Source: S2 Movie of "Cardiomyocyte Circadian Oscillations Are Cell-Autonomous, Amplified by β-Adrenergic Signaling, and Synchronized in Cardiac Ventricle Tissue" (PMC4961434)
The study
The authors culture ventricle explants or dispersed cardiomyocytes from neonatal (2-day-old) mice carrying the PER2::LUC clock reporter. They record clock gene expression, contraction rate and basal calcium, and test what tissue organisation and β-adrenergic signalling do to the rhythms.

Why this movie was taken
It is part of the basic description of the dispersed cultures, a short video used in telling cardiomyocytes from contaminating fibroblasts. Cells are on collagen-coated glass and express the calcium sensor GCaMP3 (green, brighter when calcium rises), delivered by AAV or carried as a transgene; the paper does not say which for this movie. Single panel, wide-field fluorescence, GFP filter cube, 10x objective, CCD camera on an inverted microscope. PER2::LUC light is not shown. No drug treatment is mentioned for this movie. No clock or scale bar is printed, and frame interval and duration are not stated.

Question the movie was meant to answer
Does GCaMP3 fluorescence or cell shape change over time in individual dispersed cells, in which cells, and with what pattern?

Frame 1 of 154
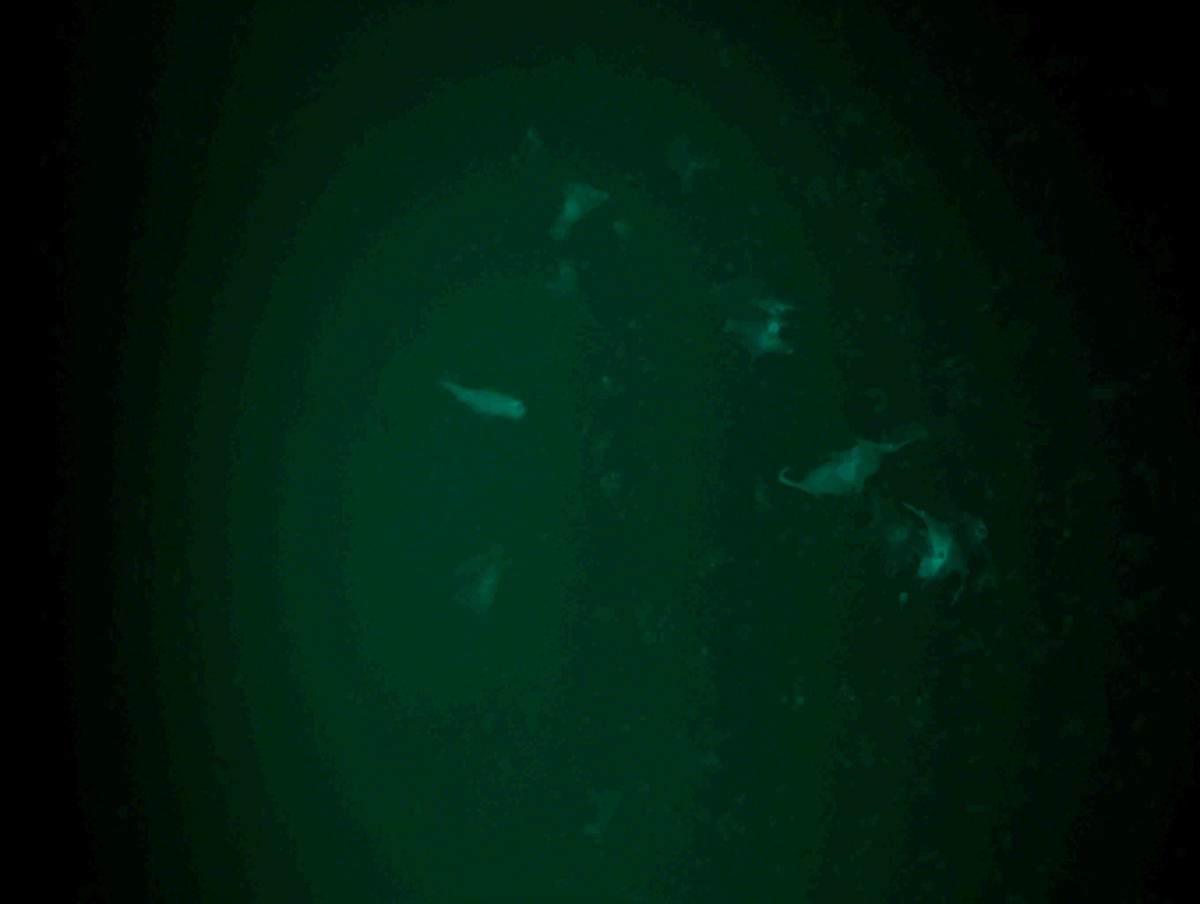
These are neonatal mouse ventricle cells, freed from their tissue and attached sparsely to collagen, where each must rely mostly on its own excitability. In cardiomyocytes generally, an action potential opens L-type calcium channels, the entering calcium triggers ryanodine receptors to release much more from the sarcoplasmic reticulum, and the rise engages the myofilaments; SERCA and sodium-calcium exchange then clear it so the cell relaxes. Many neonatal myocytes pace themselves. Cardiac fibroblasts lack this machinery and should not twitch on their own, so a repeated GCaMP3 flash coupled to shortening would mark a cardiomyocyte.

Here a handful of well-separated cells carry visible GCaMP3: a compact spindle-shaped cell, a larger cell drawn out into long curved processes, several angular, spread cells, and fainter ones among barely visible neighbours. The wide spacing means few of the bright cells touch, so any beating would probably be set cell by cell, although dim or unlabelled cells could bridge them. Shape alone does not settle identity, since neonatal myocytes in culture also spread and send out processes. Nor does brightness give calcium level, because sensor expression, cell thickness and uneven illumination all contribute. One frame cannot say whether any cell is at rest or mid-transient; this is the reference for what follows.

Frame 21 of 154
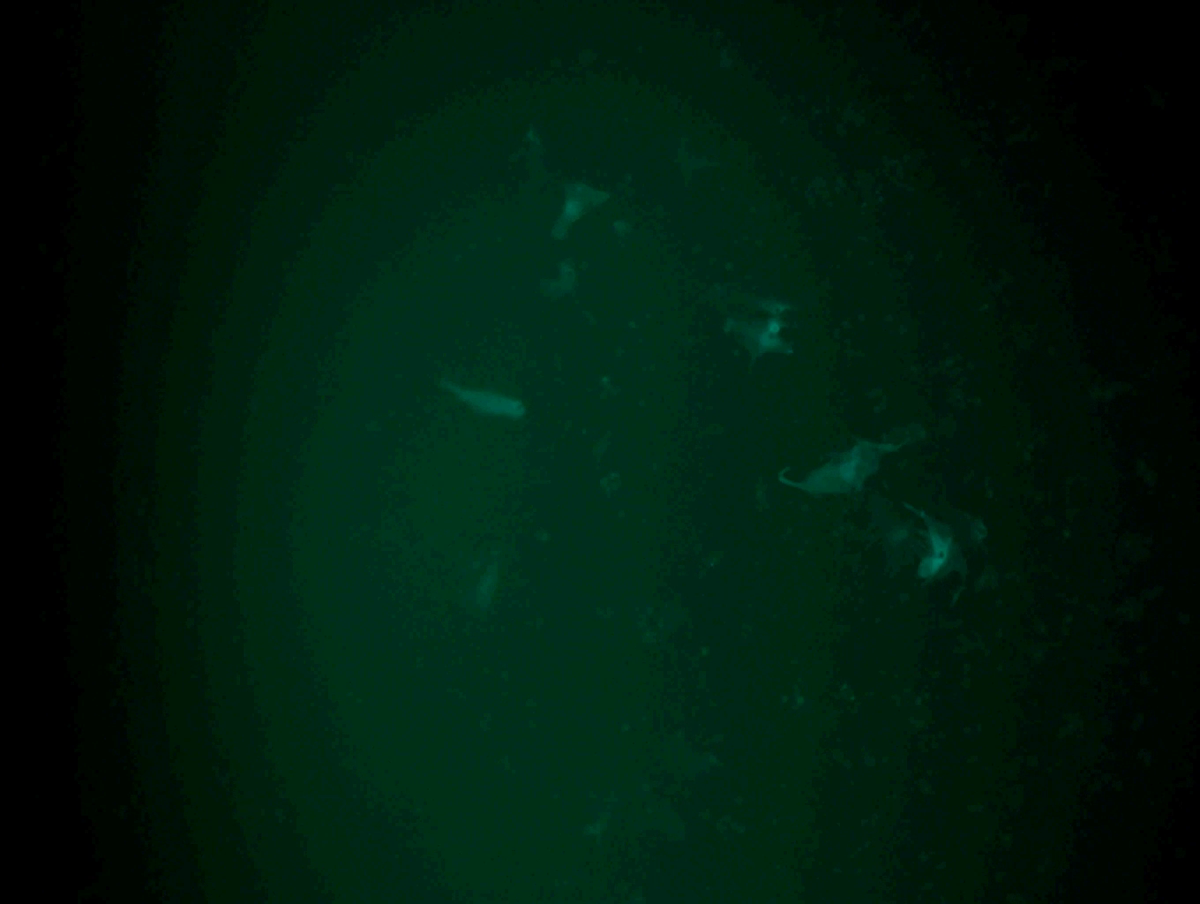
Most of the brighter cells are already firing calcium transients, each at its own pace. The spindle-shaped cell jumps in GCaMP3 signal at about frames 5, 14 and 19, each time within one or two frames, then fades slowly. The cell with long curved processes and its angular neighbour rise together every three frames or so, dipping once near frame 15. The compact triangular cell stays level until frame 12, then flashes at 12 and 17, with a faint branched cell beside it flashing in the same frame or one before. Fast rise with slower fall fits triggered release from the sarcoplasmic reticulum followed by SERCA and exchanger clearance, stretched by GCaMP3's slow calcium unbinding.

The faint spread cell beyond the spindle cell brightens and dims about every four frames, its thin side regions dropping below background between rises. Because these cells change at different frames, neither compression nor the lamp explains them. Outlines and attachments hold, so no twitch is resolved. The slowly fading background probably reflects bleaching or lamp drift, not falling basal calcium.

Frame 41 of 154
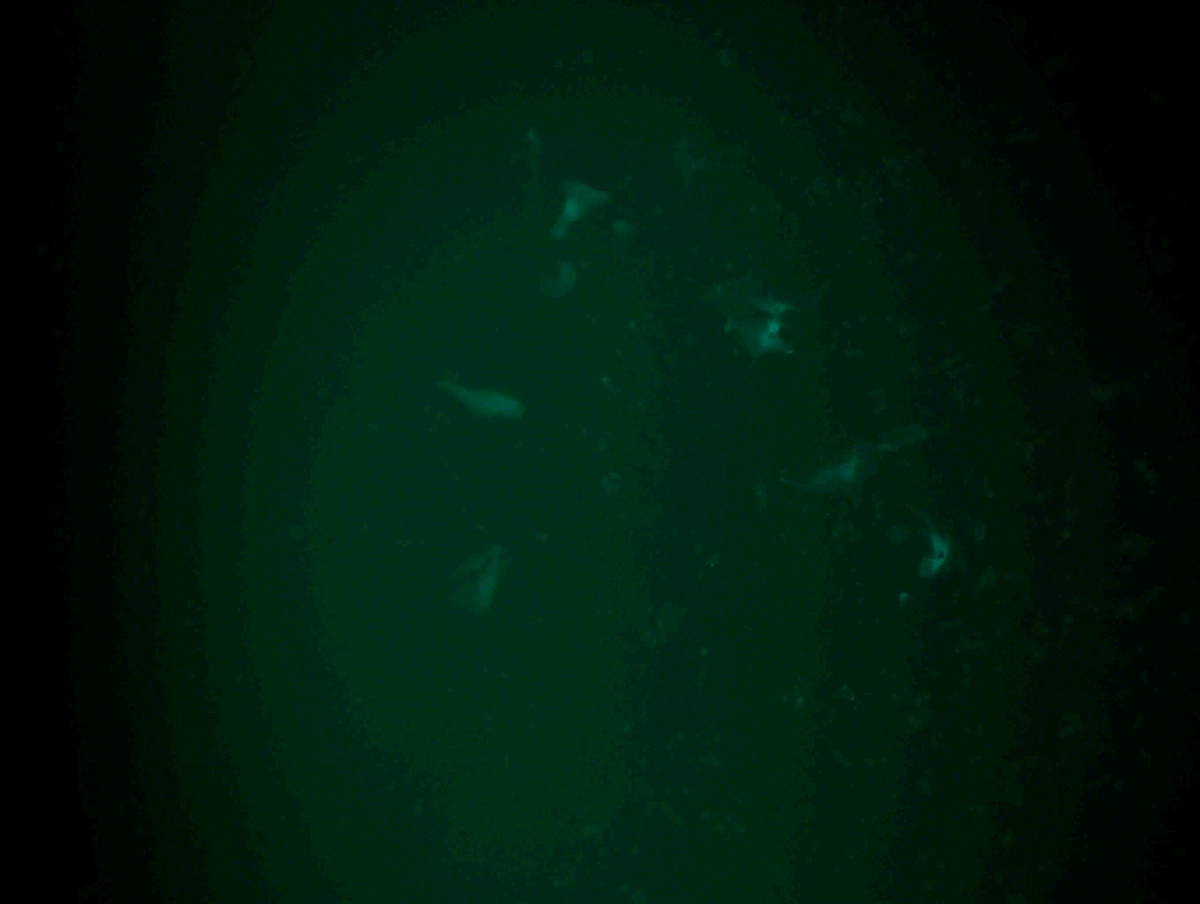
The cell with long curved processes and its angular neighbour stop firing and clear cytosolic calcium together. They fire near frames 22, 25 and 28, fade, fire once more at 33, and then no new release arrives: the curved cell loses about half of its signal over the next eight frames while its neighbour falls in step. SERCA and sodium-calcium exchange are probably removing the ion unopposed, so the earlier steady brightness was crowded transients, not rest.

Identical timing in both cells suggests coupling, perhaps through gap junctions in thin processes or a dim cell between them, although no contact is resolved. Their bodies and hooked process stay in place, so I see no shortening.

The other cells keep separate schedules. The spindle cell doubles nearly in one frame at 28, then fades until it starts another rise at 41. The triangular cell flashes at 25, 32 and 39, about every seven frames, with the faint branched cell in the same frame or just before, so these two also look coupled. The faint spread cell continues every four frames, independently of the pair.

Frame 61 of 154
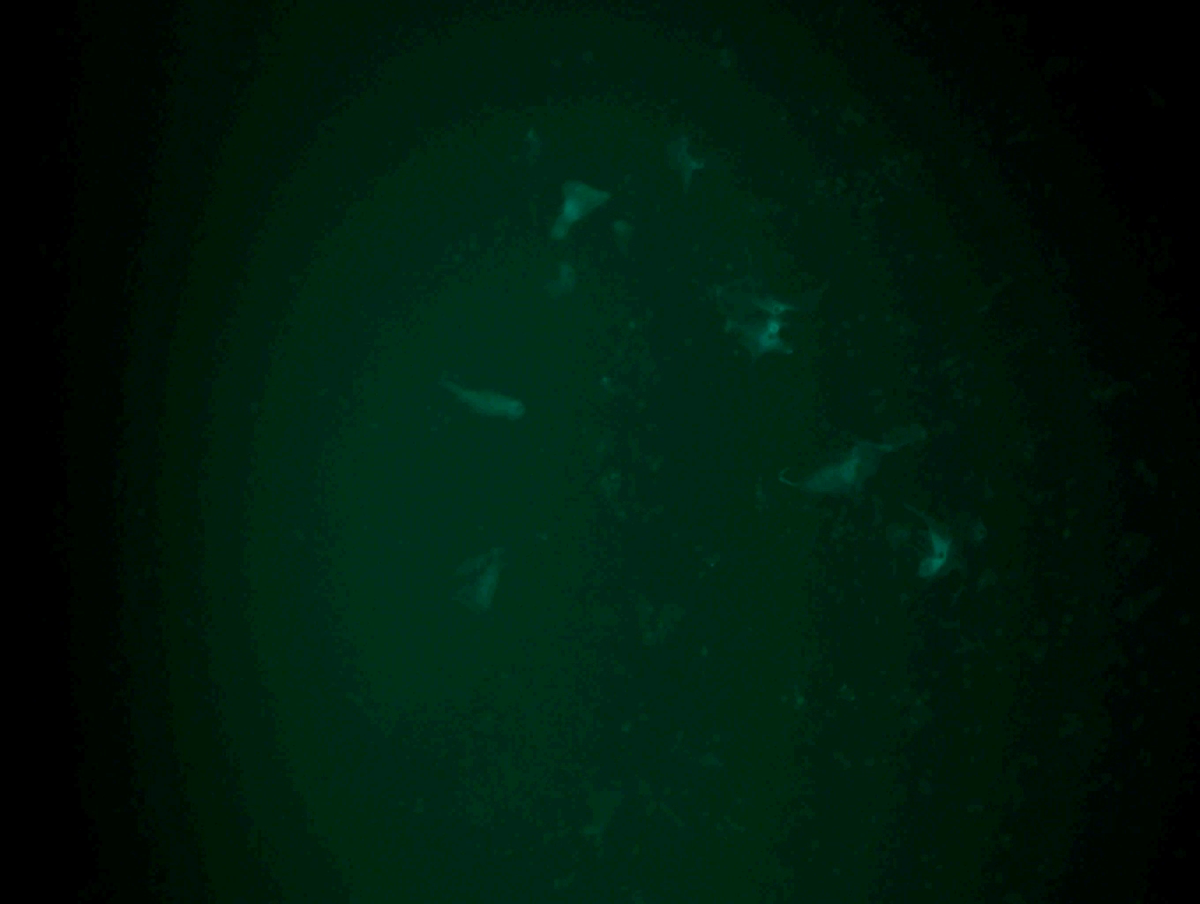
The cell with long curved processes and its angular neighbour resume firing together, then stop again. Both brighten over frames 42 and 43, and the bright phase is a run of small transients, with new rises near 46, 50, 54 and 57 and only partial decay between. Release every three or four frames outruns clearance and GCaMP3's slow unbinding, so the signals stack into a plateau. After 57 no rise comes, and both fade to the current frame.

A faint area between them rises and falls with them, as a dim bridging cell would. A faint branched group well away from the pair also brightens at the restart, about one frame later, so excitation may spread to it through cells too dim to see; in other cultures fibroblasts can link cardiomyocytes electrically (PMC3123623).

The spindle cell fires at 42, 51 and 57, out of step with the pair. The triangular cell shortens its interval from about six frames to three, with transients at 44, 50, 55, 58 and 61. Repeated cycling in these cells favours myocytes, yet hooked tip and cell bodies do not visibly shift; firm adhesion to collagen could limit shortening.

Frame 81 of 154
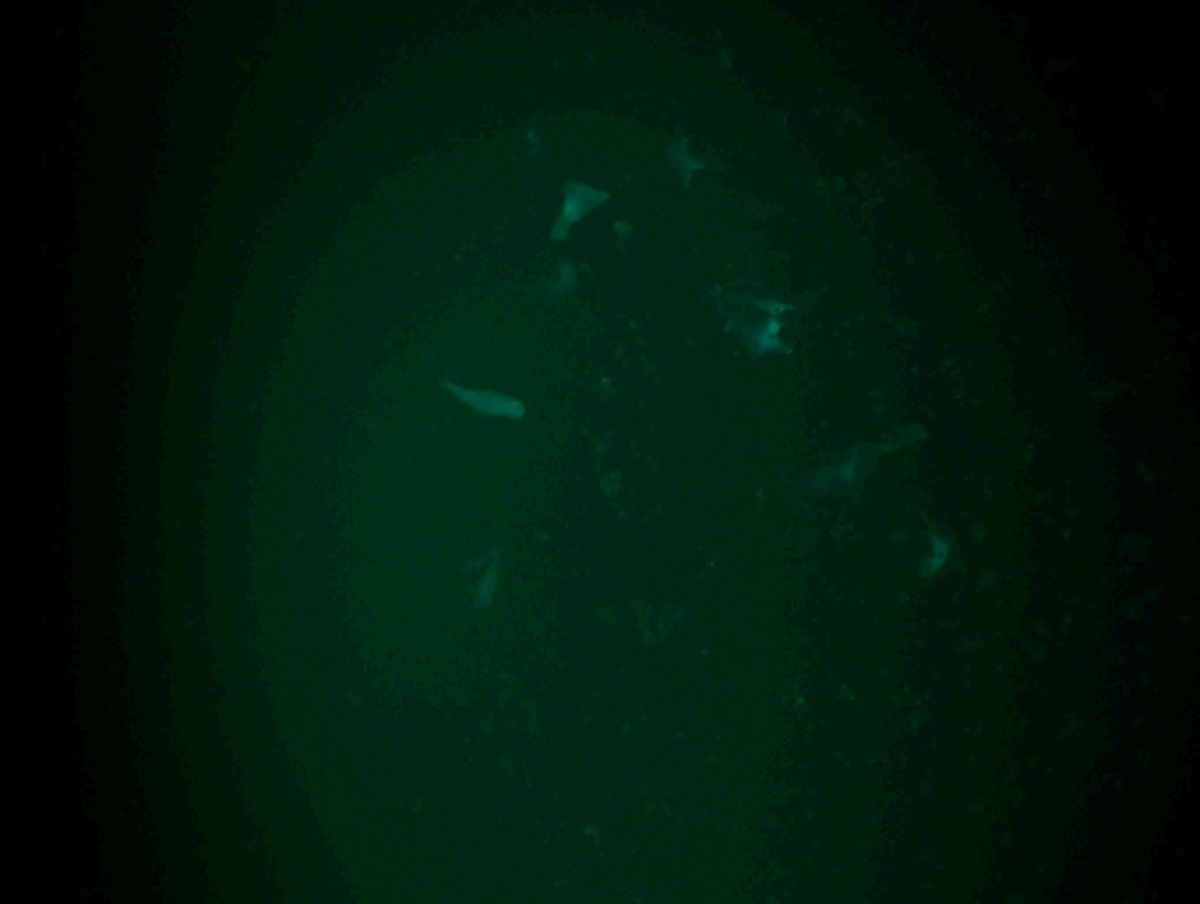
The cell with long curved processes and its angular neighbour fire one isolated, shared calcium transient. After clearing calcium for about fifteen frames, both brighten between frames 72 and 73, the curved cell doubling in that single frame, and then dim over roughly seven. The fast rise and slower decay fit calcium-triggered release from the sarcoplasmic reticulum followed by SERCA and exchanger removal, with GCaMP3's slow unbinding stretching the tail.

The faint area between them flashes in the same frame, and the distant branched group follows at 74, one frame later. Such a repeatable delay supports slow conduction through a chain of dim cells. The hooked process returns to the same place, so its disappearance reflects falling signal, not retraction; no shortening is resolved.

The faint spread cell misses a beat. Its four-frame rhythm lapses after 68, its signal falls to a dim core by 73 to 74, and it fires again at 75; the coincidence with the pair's flash is probably chance. The spindle cell fires at 64, 69, 75 and 79, and the triangular cell at 67, 74, 77 and 81, so other pacemakers keep going while the pair is mostly silent.

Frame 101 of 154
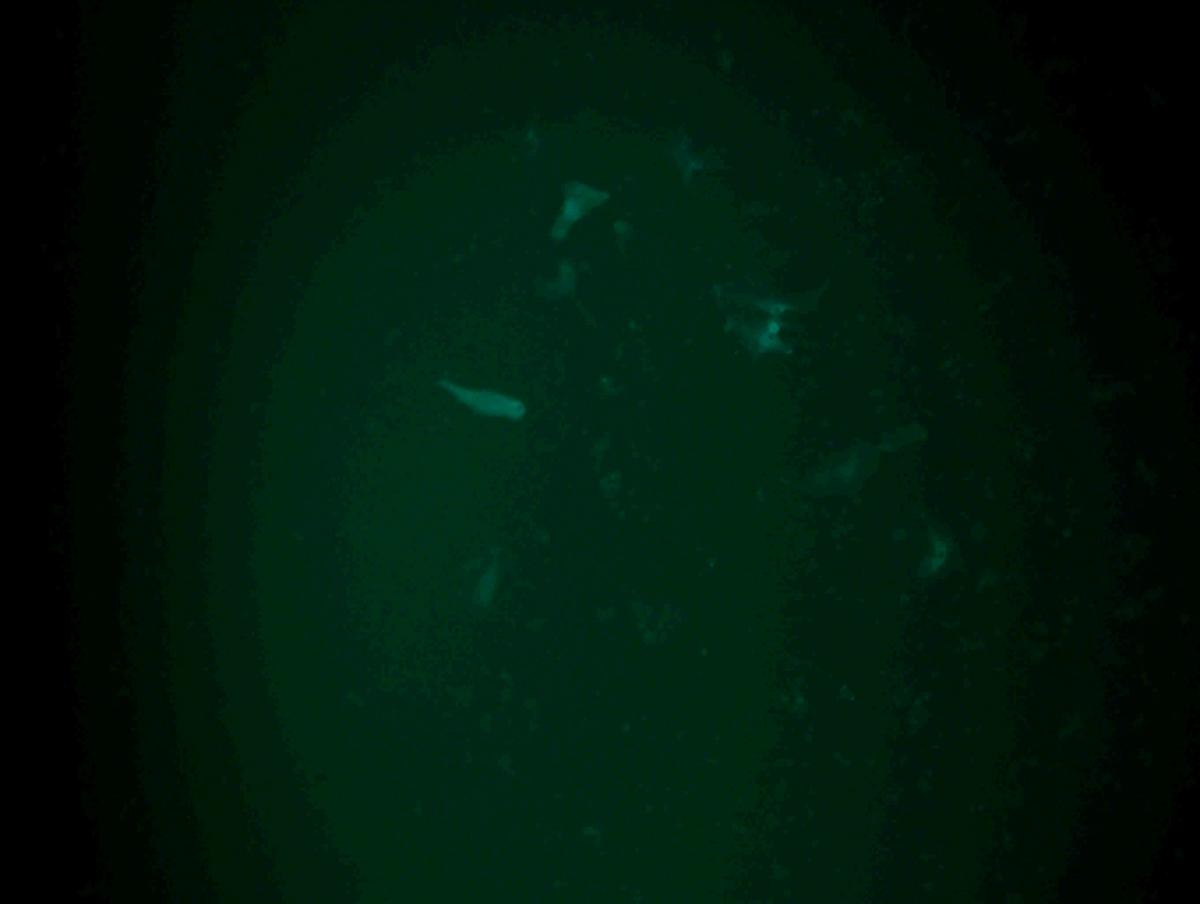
The coupled pair falls quiet: neither the cell with long curved processes nor its angular neighbour fires in this interval. They stay dim and drift slightly lower, as expected if SERCA and the exchanger have returned calcium near its resting level. The faint area between them and the distant branched group are quiet too, so the whole connected group has probably lost its trigger. Its pacing is therefore irregular; intermittent spontaneous depolarisation or calcium leaking from the sarcoplasmic reticulum could explain this, and the movie cannot separate them.

The pause is local, because other cells speed up. The spindle cell fires at 82, 88, 93, 98 and 101, so its brightening at the last sample is a real transient, out of step with the pair. Its mean signal climbs as the intervals shorten, which probably reflects transients stacking before GCaMP3 lets calcium go. The triangular cell fires every three frames from 84 to 99. The faint spread cell holds its rhythm of three to four frames. Separate rates in cells sharing one dish point to local pacemakers, not a common cue. No cell visibly shortens.

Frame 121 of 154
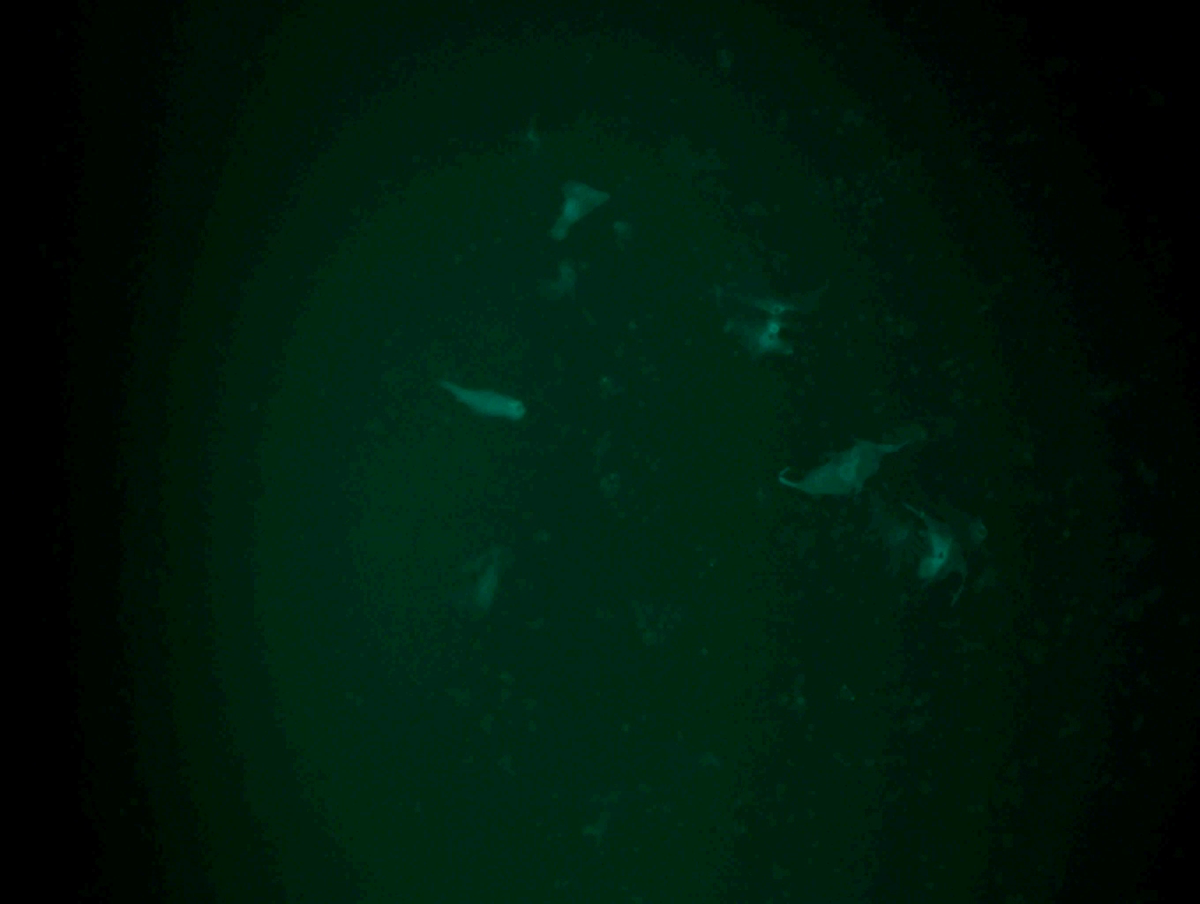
The coupled pair ends its pause and fires a new run of calcium transients. After staying dim until frame 105, the cell with long curved processes brightens over 106 and 107, falls most of the way back, rises again in steps from 113, dips, then climbs to its highest level of the interval by now; its angular neighbour follows the same sequence. The main rises come six or seven frames apart, with smaller ones between, so new release begins before calcium is cleared and the signals stack. This fits bouts of firing separated by rests.

The faint area between them brightens with them, and the distant branched group rises at 107, 114 and 120, one frame after the pair's main rises. The pair's side therefore leads and the distant group follows. The hooked tip stays fixed, so shortening is still unresolved.

The spindle cell now fires every three or four frames, too fast for its signal to fall far, and so looks steadily bright at sparse samples. The triangular cell slows instead: after transients at 103, 106 and 109, the next come at 114 and 120. Its change as the pair restarts may be coincidence.

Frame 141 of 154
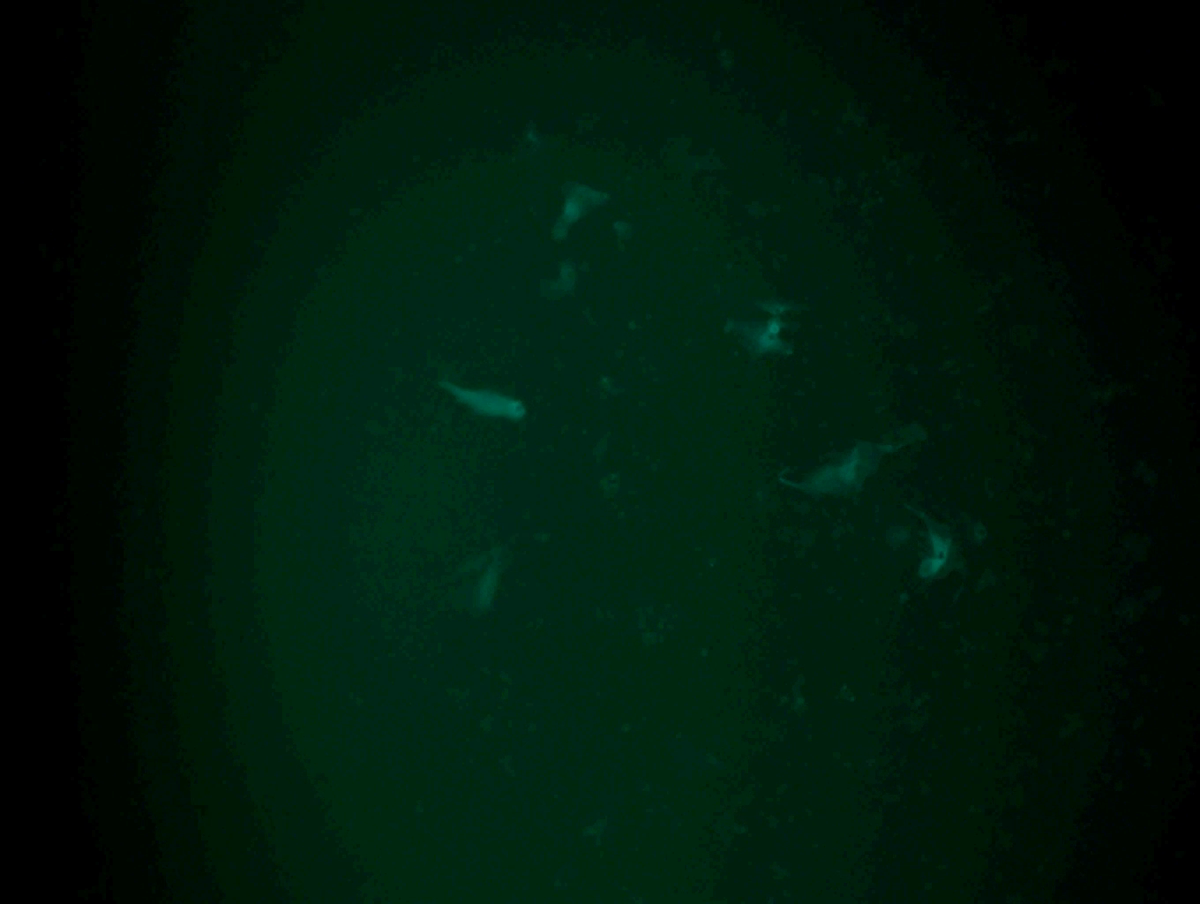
The coupled pair holds cytosolic calcium high with closely spaced transients, then begins clearing it in both cells together. The cell with long curved processes and its angular neighbour rise near frames 124, 127, 130, 134 and 137, dipping only slightly between, so each release arrives before SERCA and the exchanger can restore resting calcium. After 137 the next release is late, and the curved cell loses about a third of its signal in four frames, well short of its resting level.

The faint area between them fades too, and the distant branched group keeps its one-frame delay. The hooked tip loses signal without the body shifting, so shortening remains unresolved.

The spindle cell fires every three or four frames throughout and stays bright. The triangular cell slows to transients at 124, 130 and 135 and then only decays; its faint branched partner fires in the same frame or one before. The larger angular cell also takes part: its thin arms brighten about one frame after the triangular cell while its bright body barely changes, which suggests a second chain of coupled cells. The faint spread cell keeps its four-frame rhythm, unrelated to the pair.

